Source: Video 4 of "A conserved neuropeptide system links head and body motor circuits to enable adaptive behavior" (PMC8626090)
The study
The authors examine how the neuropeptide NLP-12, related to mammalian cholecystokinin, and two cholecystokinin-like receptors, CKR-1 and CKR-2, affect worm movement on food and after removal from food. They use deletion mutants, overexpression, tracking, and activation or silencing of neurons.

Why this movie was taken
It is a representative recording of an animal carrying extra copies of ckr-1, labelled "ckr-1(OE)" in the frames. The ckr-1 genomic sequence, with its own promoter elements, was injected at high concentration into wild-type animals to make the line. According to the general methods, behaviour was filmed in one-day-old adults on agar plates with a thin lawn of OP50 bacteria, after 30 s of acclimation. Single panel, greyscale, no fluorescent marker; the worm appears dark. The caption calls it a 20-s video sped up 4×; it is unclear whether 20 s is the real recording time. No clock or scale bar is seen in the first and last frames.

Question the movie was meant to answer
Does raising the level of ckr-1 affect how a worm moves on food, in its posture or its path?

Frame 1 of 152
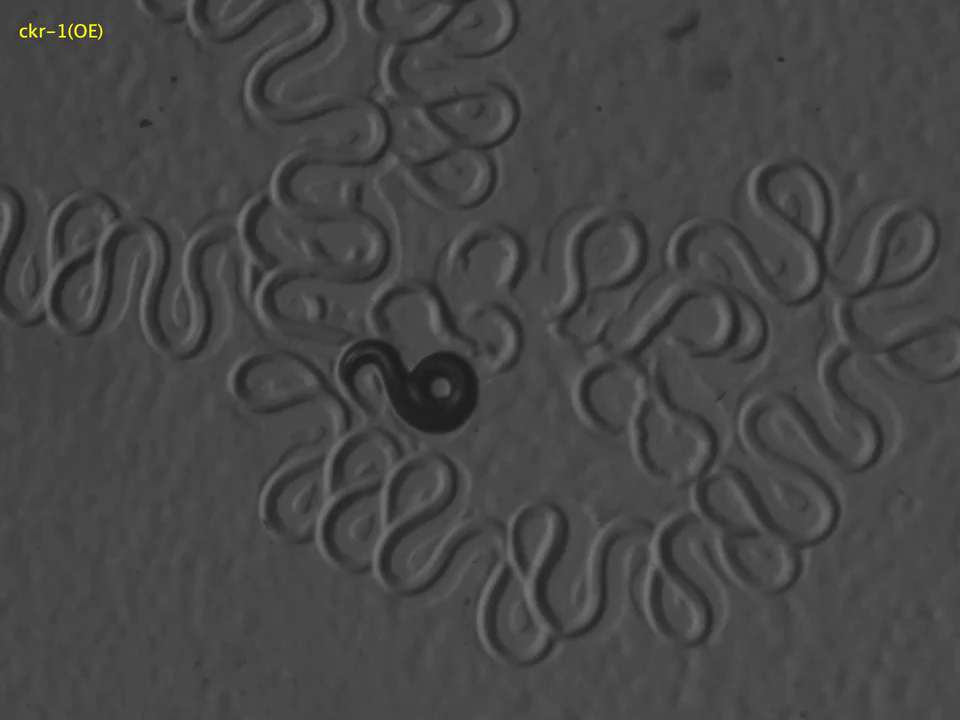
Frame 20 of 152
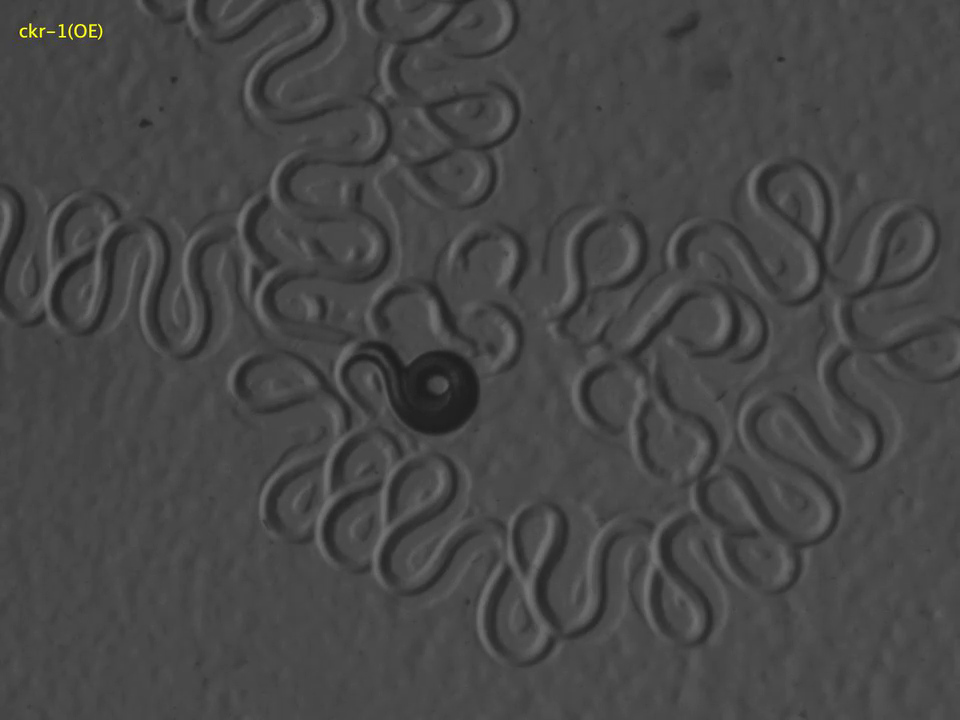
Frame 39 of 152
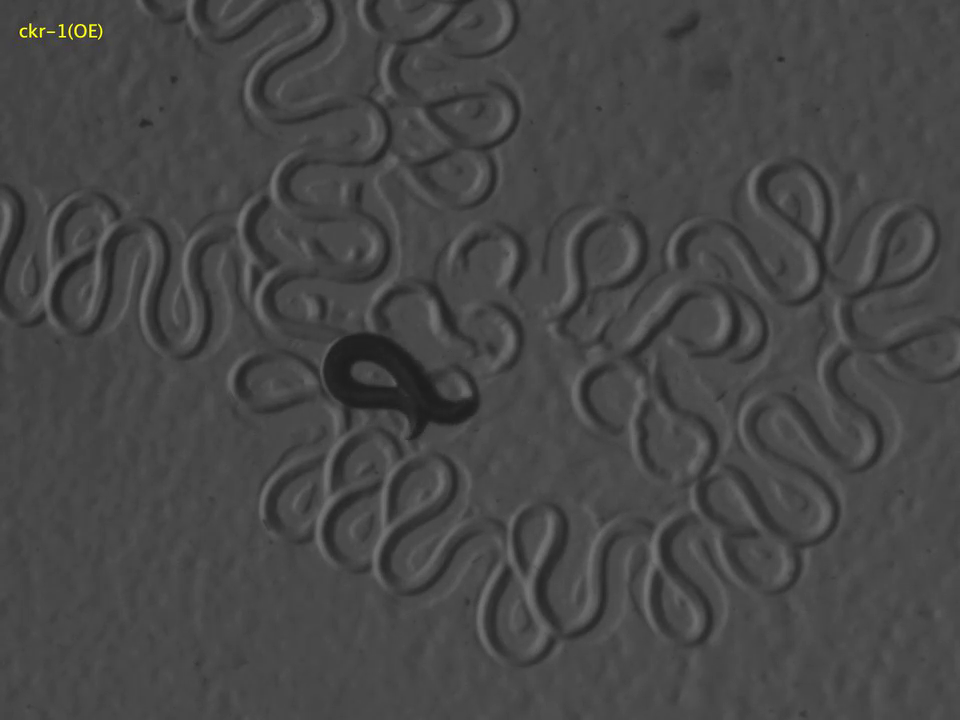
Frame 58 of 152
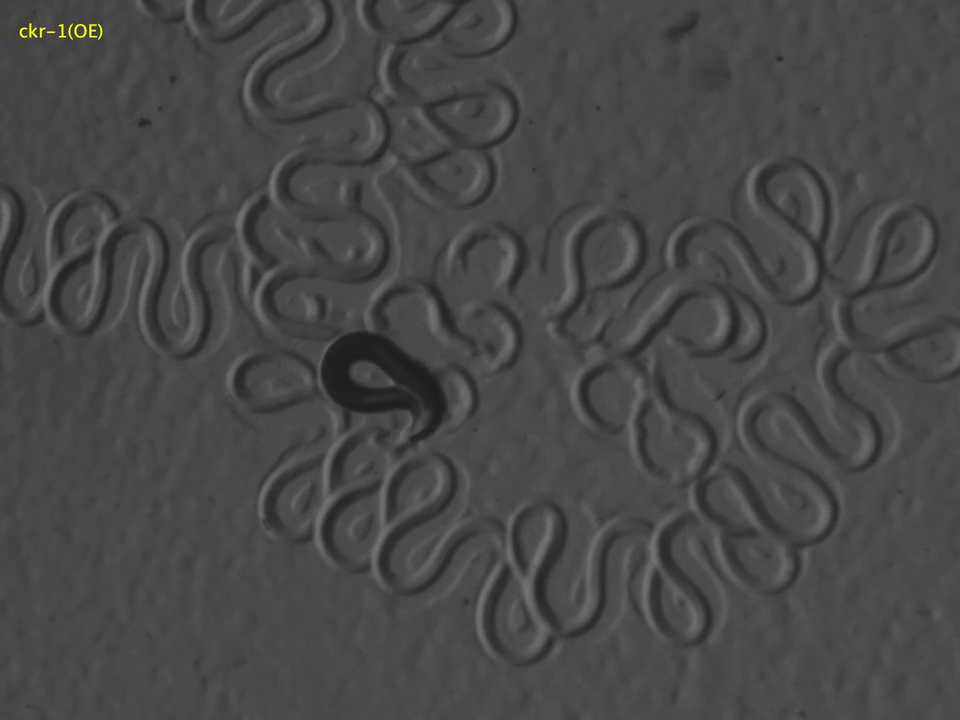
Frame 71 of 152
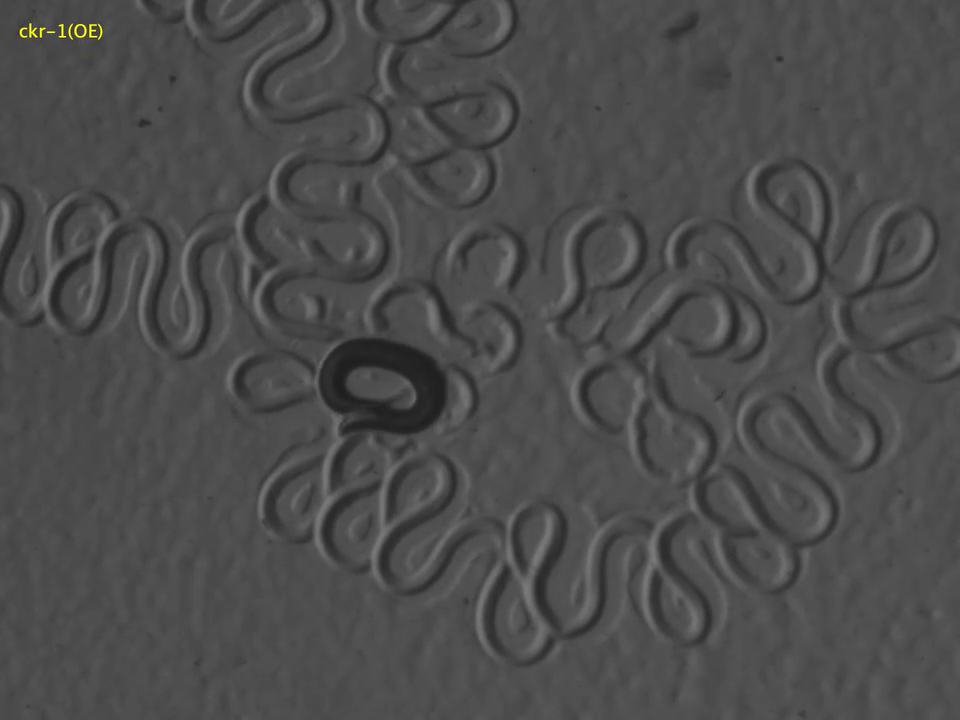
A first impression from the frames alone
Reorienting coils form on both sides of the body, and the tightest curls are repeatedly on the same side. Seen: tracing from tail to head, the starting coil (1-22), the closed loop (78-94), the head hook (113-117) and the final coil during backing (139-152) all curve to one side. The head bend that follows the first reversal and closes the omega ring (44-71) curves to the other side, as does the wider arch (91-108). The head bends linked to the two reversals are therefore on opposite sides. Established: wild-type omega turns after reversals are strongly biased to the ventral side. Inference: the worm shows no sign of rolling, so at least one of these ring-closing bends is probably dorsal. Excess CKR-1 may act on both dorsal and ventral SMD neurons and weaken the ventral bias, or it may favour one side. The earlier notes leave sidedness undetermined, but the relative side can be read without knowing which is ventral, and it does not depend on the head/tail call.

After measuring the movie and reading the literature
Overactive-receptor worm coils to both body sides
One worm carrying extra copies of the ckr-1 receptor gene closed its body into rings on both sides (two separate rings to one side, one to the other), as the paper's signed bending-angle plot already implies, and the clip cannot show whether it has lost the normal preference for turning to the belly side.

First, what could not be tested. The claim of a weakened ventral bias needs the ventral side and many completed post-reversal turns. The vulva could not be identified, and this clip holds one completed turn of that kind. Mechanism is untested.

Worms crawl on one side, so left and right bends on the plate are dorsal and ventral bends. In this single worm two-sided coiling is real: three separate rings, two left and one right. Following both ends through contact and tracing tail to head, the opening coil turns 417 degrees left, the next ring 422 degrees right, and a later loop about 230 degrees left. Automatic skeletons agree where the body does not touch itself. If the worm did not roll, at least one ring is dorsal. The support for no roll is weak: a pale patch sits at the same place on the left in two epochs, but it fades between them, and in the first the right side was as bright.

The stronger parts of the claim narrow. The last left coil re-uses the groove of the earlier left loop, with the head then tightening inside it. The right loop was laid down tail-first in backing, before the head added to it. The second reversal is unfinished. Left coils are at most slightly tighter; one right bend was tighter than the left loop in the same frame.

Other movies are mixed but favour general exaggeration. The nlp-12 overexpressor alternates sides in four of four inspected loops out of nine detected. The SMD-specific ckr-1 worm closed three of three on the right, which counts against a simple two-sided account. Neither wild-type movie showed rings in the sampled frames.

The paper already plots the main point. Figure 4B spreads signed bending angles for ckr-1(OE) almost evenly, with peaks near minus and plus 170 degrees; Figure 6C has strong bands of both signs; the text describes steep bends and coiling. Broad curves in 6B and 6E lack extreme peaks in some groups. Dorsal and ventral are not named in the passages read. Figure 6 supplement 1 and Figure 5 stayed unopened when the calls ran out. Wild-type deep turns are known to be ventrally biased, and nlp-12 overexpression to cause coiling.

Best reading, about 0.7: excess CKR-1 deepens the ordinary wave until either side can close. The decisive test is coil side in many animals with the vulva visible, forward runs and completed post-reversal turns counted separately.

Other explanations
1. Weakened ventral bias of turns after reversals (first reader), about 0.1. Needs ventral side known and many completed turns; not possible here (1 completed turn, side unknown). For: that one ring is opposite to the other two. Against: if right is ventral it is an ordinary ventral turn; its loop began tail-first.
2. A standing side preference, for example through one SMD pair, about 0.15. For: 3 of 3 right loops in video 5, slightly tighter left coils here. Against: ring count here is only 2 to 1, nlp-12(OE) alternates, Fig 4B is nearly even. Left and right cannot be compared between worms without the ventral side; SMDD-only or SMDV-only overexpression was not available.
3. Worm rolled between coils, about 0.05. Against: continuous bend sequence; pale patch on the same side in two epochs. For: the patch is intermittent, and in the first epoch the right side was equally bright.
4. Head and tail swapped, about 0.05 and separate from the others. Would flip every sign, not the relative sides, and would turn reversals into forward runs.
5. Splice or display artefact, below 0.02.

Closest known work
Nearest: PMC8626090 (source, opened): same strain, deep bends of both signs and coiling; does not assign dorsal or ventral in the passages read. Left as new: only the order and relative side of individual rings in one worm.
PMC5030097 (opened): wild-type omega and deeper delta turns are ventrally biased; cites SMD for turn amplitude and RIV for ventral bias. No ckr-1.
PMC4148232 (opened): nlp-12 overexpression increases high-angle turns, causes bouts of coiling and persists on food; loss of nlp-12 does not significantly lower omega turns. No side for coils in the passages read.
PMC3614513 (abstract only): tyramine and SER-2 support the tight ventral escape turn.
PMC6010301 (abstract only): SMDD proprioception and head steering.

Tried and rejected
Vulva search: edge bumps near (350,495) and (440,375) stay fixed while the body moves, so they are track edges. The pale patch is intermittent, not clearly one-sided in frames 42-52 and somewhat far forward, so it was not used to name ventral. Automatic skeletons failed at self-contact (frames 131-132) and thin trail inflated length from about frame 127, so those shapes were hand-traced. Counting the final coil as a new event was rejected. A search for lost ventral bias in coilers found no match. Could not be run: ventral-side scoring, many animals, SMDD or SMDV alone.

